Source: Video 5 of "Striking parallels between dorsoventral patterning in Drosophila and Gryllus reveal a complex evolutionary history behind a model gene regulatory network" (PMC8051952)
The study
The authors ask how the Toll and BMP signalling pathways pattern the dorsoventral axis of the cricket embryo, using RNAi knockdown, marker gene staining and live imaging, and compare it with other insects.

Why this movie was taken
It is the live-imaging part of the test of the Toll receptor gene Gb-Toll1. Mothers of the transgenic line pXLBGact Histone2B:eGFP were injected with Gb-Toll1 double-stranded RNA (parental RNAi) and their eggs filmed. Histone2B:eGFP labels nuclei, shown in greyscale. Four whole eggs are stacked: one control above the horizontal line, three Gb-Toll1 RNAi eggs below it. Anterior is left and ventral is down. Filming starts at the uniform blastoderm stage (egg stage 2). The printed clock, top right, runs from 0 to 62 h in 249 frames, so about 15 min per frame. Eggs were filmed at 25–27°C on an AxioZoom.V16 microscope as projected image stacks. No scale bar is shown.

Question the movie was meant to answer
Does reducing Toll1 change how nuclei and cells are distributed and move during early development, and if so, when and where in the egg?

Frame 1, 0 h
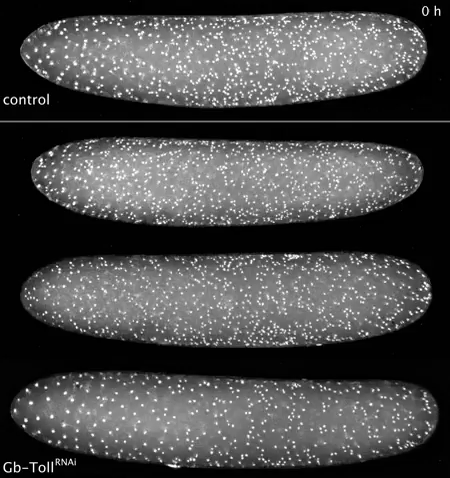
Each egg is a yolk mass wrapped in a thin layer of nuclei, labelled by Histone2B:eGFP. In crickets, cleavage nuclei multiply within the yolk, spread to the surface and form a blastoderm. Part of it then condenses into the germ rudiment, the future embryo, toward the posterior and ventral side, while the remaining cells become the extraembryonic serosa. In other insects, Toll activated on the ventral side sends the transcription factor Dorsal into nuclei and sets ventral fates, while BMP promotes dorsal ones. Injecting the mother with double-stranded RNA should lower Toll1 in her eggs, testing whether this ventral cue also decides where cells gather.

All four eggs are at the uniform blastoderm stage: nuclei already cover the surface from pole to pole, with no condensed rudiment. Coverage is not perfectly even. Control nuclei are sparser anteriorly and denser through the middle and ventral side, but two knockdown eggs also show some ventral crowding, so this is not yet a Toll1 difference. The lowest knockdown egg has fewer, more widely spaced nuclei, especially anteriorly. It is probably slightly younger, with fewer divisions completed, so its timing needs cautious comparison. Close pairs of nuclei in several places suggest recent divisions, though one frame cannot prove it.

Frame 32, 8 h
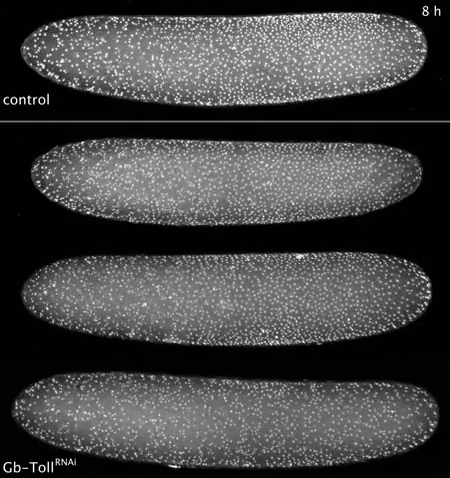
The blastoderm is still multiplying, and its nuclei are settling into a more orderly sheet. Nuclei increase in all four eggs, most obviously in the lowest knockdown egg, whose empty anterior surface fills in. This fits the earlier reading that it was younger, and shows that Toll1 knockdown does not block proliferation. Nuclei also become smaller and fainter, especially in the knockdowns, probably because repeated divisions partition chromatin and Histone2B:eGFP.

From about 5–6 h, nuclei in the posterior half of the control and upper two knockdown eggs space out evenly, while anterior nuclei stay irregular. Mutual spacing between neighbours, probably with cell boundaries forming, could produce this lattice, but membranes are unlabelled.

The control has its densest patch on the posterior dorsal side; the knockdowns are more uniform there, though the middle one is somewhat crowded both dorsally and ventrally. With one control and unequal ages, this is only a hint of a Toll1 effect. No egg has a condensed germ rudiment yet.

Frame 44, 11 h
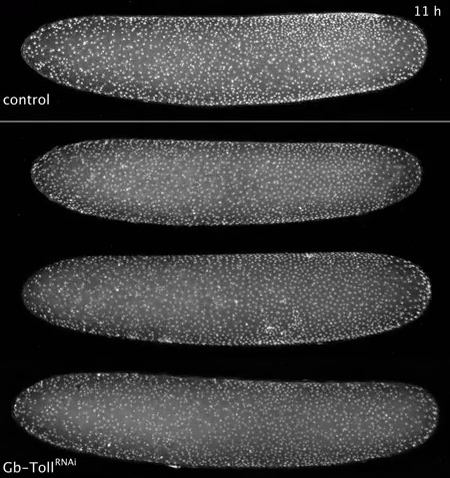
The blastoderm is finishing its multiplication and refining its spacing. Nuclear numbers level off in the control and upper two knockdown eggs, at roughly 1,000 on the visible side, and the lowest egg catches up. In the upper knockdown egg, nuclei that were irregular toward the anterior become smaller and more evenly spaced. Mutual spacing, perhaps helped by cell boundary formation, therefore still works after Toll1 knockdown. In the control and upper two knockdowns, posterior nuclei also drift slowly toward the pole by a little over one nuclear spacing, without a clear dorsoventral flow. Nuclei and yolk dim together in all four eggs, so this dimming is mostly an imaging change and says little about further division.

The control keeps its dense posterior dorsal patch, and its posterior ventral edge crowds steadily: its signal rises from about 1.2 to 1.3 times that of the anterior ventral edge. This is probably an early step towards gathering the rudiment, though no condensed rudiment has formed. The knockdown ventral edges change less or not at all, so a small difference is emerging.

In the middle knockdown egg, a small ventral cluster with nuclei curving around it develops over about two hours. Because it is local and in one egg, it is probably a disturbance such as local damage or abnormal division, rather than a patterning effect.

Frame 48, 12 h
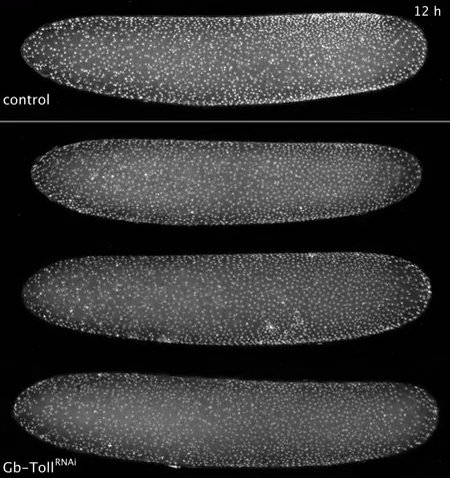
The control blastoderm may be starting to shift, while the knockdown sheets show no dorsoventral movement. Over this hour, posterior dorsal nuclei in the control drift slightly toward the ventral side and the posterior pole, by about half a nuclear spacing. Posterior nuclei in the middle and lowest knockdown eggs drift poleward but not ventrally, and the upper egg's hardly move. A drift this small could be local rearrangement, but its ventral component appears only in the control. In all four eggs the sheet keeps its coverage and spacing. In the anterior half of the upper knockdown egg, the bright nuclei differ from one moment to the next. Scattered, unsynchronised chromatin condensation before division could explain this, but so could small depth shifts, and no division can be followed clearly.

The control's posterior dorsal patch becomes a little denser, and its posterior ventral side continues to crowd. The knockdowns keep a more even posterior lattice, with almost unchanged ventral edges. The contrast is therefore growing slowly, although with one control it cannot yet be assigned to Toll1 loss.

The ventral cluster in the middle knockdown egg stays in place without spreading or drawing in the surrounding sheet, which supports a local disturbance over rudiment formation.

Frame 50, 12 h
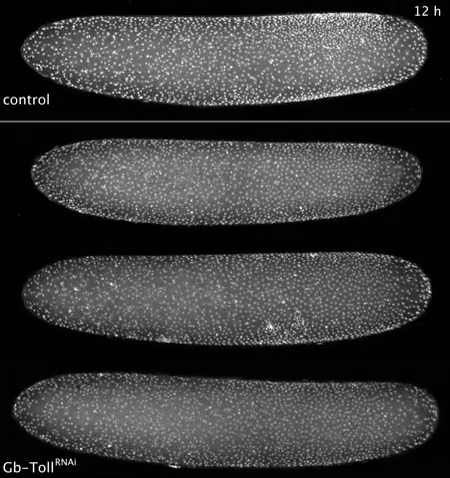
The blastoderm mostly holds its arrangement over this short interval, but the control is packing cells more tightly along its posterior ventral margin. Nuclei there now form a more continuous, crowded band, about 1.5 times as bright as the anterior ventral edge, while those on the neighbouring lateral surface stay separate. This continues a steady rise, so early gathering toward the rudiment is more likely than a passing change, although local division or viewing the curved sheet edge-on could add to it. Posterior dorsal nuclei keep creeping ventrally and toward the pole, by less than half a nuclear spacing. The control's posterior dorsal patch remains dense.

The knockdown eggs show no matching ventral tightening. In the upper one, posterior nuclei keep their even spacing and stay in place, so the sheet is intact and simply not condensing. This is the direction expected if Toll1 helps gather ventral cells, but the change is small and there is only one control.

Scattered bright nuclei fade in the upper knockdown's anterior half while others appear in the middle one, consistent with brief, unsynchronised chromatin condensation, though no division can be traced.

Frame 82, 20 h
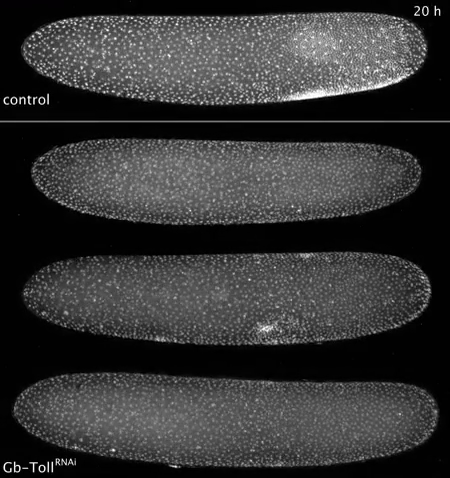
The control blastoderm is now separating into a germ rudiment and presumptive serosa. Its posterior ventral band keeps tightening, most rapidly up to about 16 h. By 20 h, it is a thick, dense strip whose anterior part is brightest, suggesting piled-up or very closely packed cells. The posterior dorsal crowding leaves the dorsal margin and focuses into a lateral patch: dorsal cells flow ventrally by about 6% of the egg length and toward the pole by about 3–4%, while cells low on the flank creep slightly dorsally. The rudiment is therefore narrowing from both sides as well as gathering ventrally. Small, packed nuclei fill the posterior flank, while larger, spaced nuclei remain anteriorly and dorsally, as expected for future serosa. Larger nuclei scattered over the packed field mostly persist for an hour or more, so brief divisions explain few of them; they may be serosal cells above the rudiment or yolk nuclei beneath it.

All three knockdown eggs stay nearly uniform and almost still, without condensation. A Toll1-dependent cue probably directs this gathering, perhaps by changing cell movement and adhesion downstream of Dorsal, though a delay is still possible. The middle egg's cluster brightens without recruiting the surrounding sheet, so it still looks like a local defect.

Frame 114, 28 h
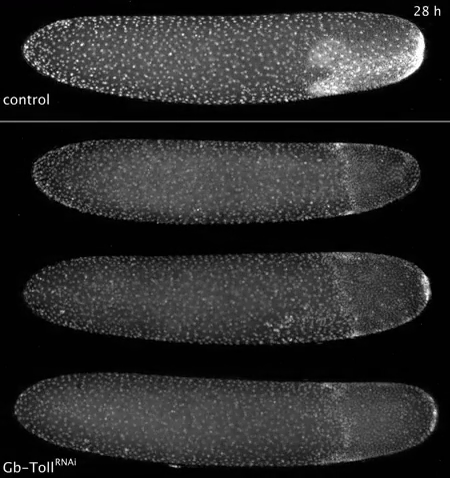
The knockdown eggs do condense a rudiment, but around the whole circumference instead of toward the ventral side. A boundary appears roughly a third of the egg length from the posterior pole, at about 23–24 h in the lower two eggs and 24–25 h in the upper one. It sharpens into a ring with crowded nuclei at both its dorsal and ventral margins, and moves toward the posterior pole by about 2–3% of the egg length per hour, with the posterior nuclei flowing the same way. By 28 h it encloses a cap of small, packed nuclei in roughly the last fifth to quarter of each egg, with spaced, probably serosal nuclei anteriorly. This corrects my suggestion that Toll1 directs gathering itself: embryonic and serosal territories still separate along the anteroposterior axis, and Toll1 probably supplies the ventral bias, with some delay possible.

In the control, the lateral patch, probably a head lobe, joins the ventral strip posteriorly, while a notch still separates the two anteriorly. The strip spreads onto the flank after about 25 h while its anterior edge retreats, and nuclei pile up at the posterior pole. The embryo is probably starting to move around the pole.

The middle knockdown's cluster loosens into separate nuclei outside the cap, supporting a local defect.

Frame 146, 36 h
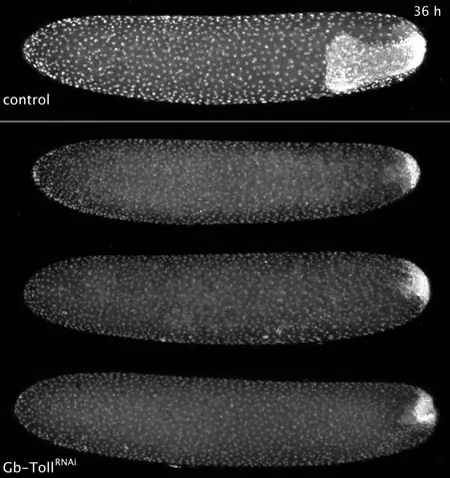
The knockdown eggs now gather their whole embryonic cap into a compact mass at the posterior pole, while the serosa spreads over the surface it leaves. In the upper egg, the ring closes in at a steady 2–3% of the egg length per hour until about 32 h, staying roughly circumferential until the pole. The other two rings become harder to trace, but all three eggs end with spaced, probably serosal nuclei where packed ones lay. Contraction of the cap, pulling by its margin and serosal spreading could all contribute. The masses finish uneven: the middle egg's is dorsally biased and the lowest egg's is notched, probably by folding. Blurred signal anterior to the mass, clearest in the upper egg, suggests tissue entering the yolk.

The control condenses over the same hours into a sharply bounded germ band. The anterior notch between the lateral patch and the ventral strip fills by about 31–32 h, probably joining two head lobes into one broad head, with a narrower trunk and dense tissue at the pole behind it. From about 33 h, spaced nuclei line the ventral margin, so the band now lies on the flank. The surrounding nuclei do not roll with it; either the band shifted or it narrowed around a midline turned slightly toward the viewer. Toll1 loss thus spares compaction and serosal expansion but removes the elongated, ventrally organised form.

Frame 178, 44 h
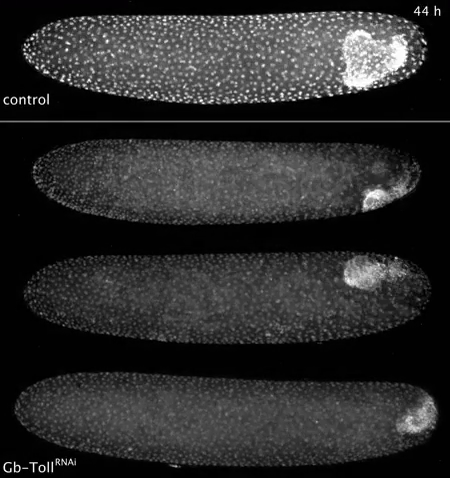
The embryos now detach from the posterior pole as the serosa takes over that surface. The control germ band shortens by about a third: its head margin moves slightly posteriorly while its rear end, still at the pole at 40–41 h, withdraws anteriorly by 43–44 h. Large, spaced nuclei, probably serosal, occupy the vacated pole and lie over the embryo. Tissue contraction, serosal closure and sinking or folding into the yolk could all contribute; in crickets, the embryo normally enters the yolk during anatrepsis.

The knockdown masses do not remain inert caps. The middle one elongates anteriorly along the dorsal side from about 39 h; the upper one shifts ventrally, then advances fastest after 41 h. Both develop rounded fronts with thinning tails toward the pole, probably compact or tube-like embryos being drawn into the yolk. The lowest broadens but stays at the pole. Toll1 loss thus spares the inward-movement machinery, while the opposite paths suggest that its dorsoventral direction is no longer reliably set, although three eggs cannot establish randomness.

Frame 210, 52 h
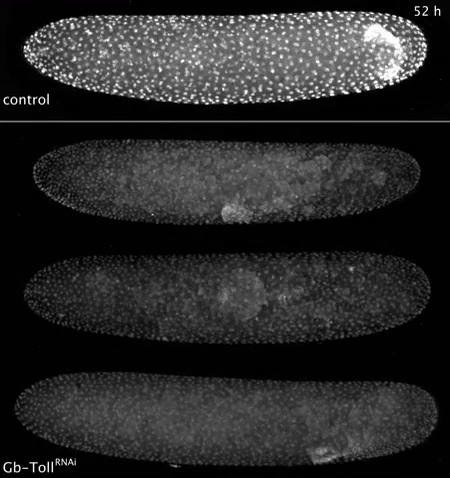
The knockdown embryos now travel far into their eggs beneath an apparently complete serosa, while the visible head region of the control stays near the posterior pole. The upper embryo's rounded front advances fairly steadily along the ventral side by over a third of an egg length. The middle one moves nearly as far but drifts from dorsal to central, and its disc dims and blurs, probably as it sinks into yolk. Their tails thin and largely fade, through sinking or dispersal. The lowest leaves the pole by about 47–48 h and runs anteriorly and ventrally, so its earlier stay was a delay. With two ventral paths and one drifting inward, the evidence for unreliable direction weakens.

The control's broad head region narrows into a dense crescent while its anterior margin shifts toward the pole. The head is probably following the trunk into the yolk, although tissue folding could contribute. In milkweed bugs, the embryo likewise invaginates into the yolk at its posterior end [PMC4423117]. The control's leading end is then hidden, and how far it has travelled cannot be compared with the knockdowns. Toll1 loss thus spares inward movement but probably disrupts the ventral geometry that makes it an orderly turn.

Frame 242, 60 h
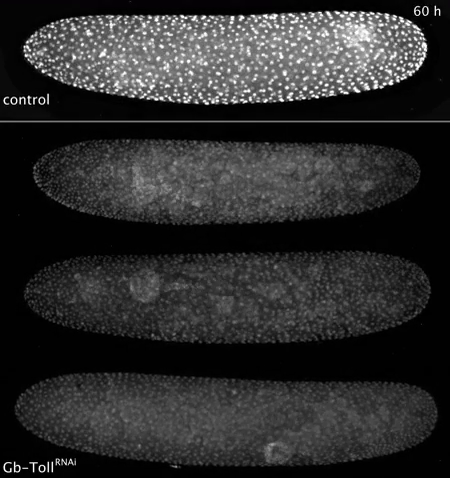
The control embryo now completes its entry into the yolk, while the knockdown embryos keep moving anteriorly. The control's crescent dims first on its ventral side, and by 56 h only a blurred dorsal patch remains beneath evenly spaced, probably serosal nuclei. The last of the head region has probably followed the trunk inward, which fits anatrepsis.

The upper and middle knockdown embryos advance by about a fifth to a quarter of an egg length, fastest before about 57–58 h. The upper leaves the ventral side and becomes a diffuse, irregular mass, probably by sinking or deforming. The middle one's disc appears taller around 56 h, then becomes a smaller round body by 60 h. Both embryos show unnaturally straight front edges in these hours, probably from image projection, so their outlines are less secure than their advance. The middle one's thin trailing strand is visible again, so at least this tail had not simply dispersed. The lowest creeps along the ventral side and rounds into a bright-rimmed ring, suggesting a hollow or tube-like tissue.

The drift from ventral to central further weakens the case for fixed opposite paths. Toll1 loss spares transport through yolk but not embryo shape; continued tissue contraction or yolk movement could drive it.

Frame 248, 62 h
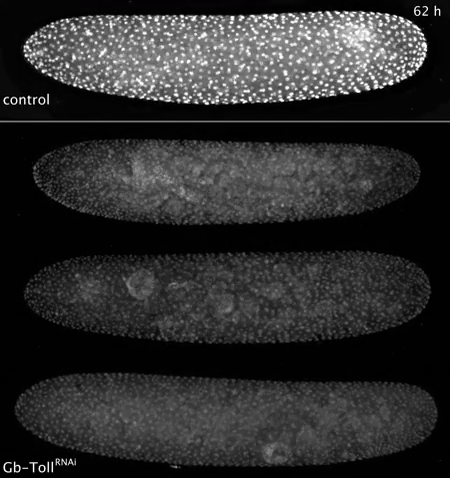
The embryos have almost stopped travelling within their eggs, and the knockdown embryos now mainly change shape. The middle embryo shifts only slightly anteriorly and dorsally, while its even disc gains a brighter rim, strongest at the front, around a dimmer centre, as a hollow ball or tube would, although tilting could contribute. Its trailing strand shortens and stays separated by a gap. A second, smaller body brightens in the mid-egg yolk behind it; yolk cells or detached embryonic tissue are both possible. In the upper egg, the bright, closely packed nuclei rearrange within the diffuse mass into an oblique strand running posteriorly and ventrally, probably folded or twisting tissue, although its straight front edge still makes the outline uncertain. The lowest embryo keeps its ventral ring and barely moves.

The control's blurred posterior dorsal patch persists beneath stationary, spaced serosal nuclei, consistent with an embryo resting in yolk after anatrepsis.

Across these eggs, Toll1 knockdown leaves proliferation, serosa formation, condensation and inward movement possible, but removes the early ventral bias in cell gathering. Compact, rounded embryos result; ventral fate loss is likely, but nuclei alone cannot show it.

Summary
The cricket blastoderm divides its cells between a posterior-ventral embryo and a surrounding serosa, then moves the embryo into the yolk. From 0 to 12 h, nuclei in all four eggs multiply and space out into a sheet. In the control, the posterior ventral side crowds gradually from about 8 h and tightens clearly after 12 h, while dorsal cells flow ventrally and toward the pole by about 6% and 3–4% of the egg length by 20 h. This forms a probable head lobe by 20 h that joins the ventral strip by 28 h. The rudiment compacts by 36 h, leaves the pole by 44 h and is mostly within yolk by 56 h, consistent with anatrepsis.

The Toll1-knockdown sheets stay nearly uniform until 23–25 h, then form a circumferential boundary enclosing a posterior cap. The boundary moves poleward by about 2–3% of the egg length per hour, the caps contract to the pole by 36 h and become rounded masses that travel anteriorly until about 60 h. Embryo–serosa separation, compaction and inward movement therefore persist, while ventral gathering is lost. Toll1 probably supplies this ventral bias through Dorsal, which is unlabelled here.

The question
Yes: reducing Toll1 changes where cells gather and how they move. Early proliferation and spacing look similar. The difference builds slowly in the posterior half between 8 and 12 h and is clear by 20 h, when only the control has a ventral condensation and cells leaving the dorsal side. At 28 h, the control rudiment is ventral and lateral, but all three knockdowns have a cap around the circumference. By 44–62 h, the knockdown embryos are rounded and travel anteriorly through the egg. The movie answers clearly for overall distribution, flow and timing, but partly for mechanism: there is one control, eggs may differ in age, single cells are not followed, and nuclei do not reveal fate.

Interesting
1. Two knockdown embryos reach the anterior third by 62 h. The control cannot be compared directly: its visible part is the head, and its trunk is hidden in yolk. In the bug Rhodnius, dorsal knockdown gives short, tube-like embryos that are often displaced anteriorly, with randomised dorsoventral placement [PMC4407881], although those embryos fail to enter the yolk. The travel here is clear, the cause a guess; a compact, rounded embryo might move through yolk more easily or lack a stopping cue. Tracking more eggs with membrane and yolk labels, with and without actomyosin inhibition, would test it.

2. The knockdown boundary at 28 h tilts slightly, reaching about 2% of the egg length further anteriorly on the dorsal side in all three eggs. Egg curvature may explain part of it, or some dorsoventral asymmetry may remain. I have low confidence. Three-dimensional reconstruction, stronger knockdown and BMP co-knockdown could separate these.

3. Serosal nuclei in the control are about four times more contrasted than in the knockdowns by 62 h, although nuclei were similarly bright in the control and upper two knockdowns at 0 h. Their apparent size and density differ little. Another control egg from the same study dims steadily over 46 h, while a BMP-knockdown egg brightens, so the difference need not come from Toll1; transgene dose or timing, or display scaling, is more likely. DNA quantification in several stage-matched eggs would help.

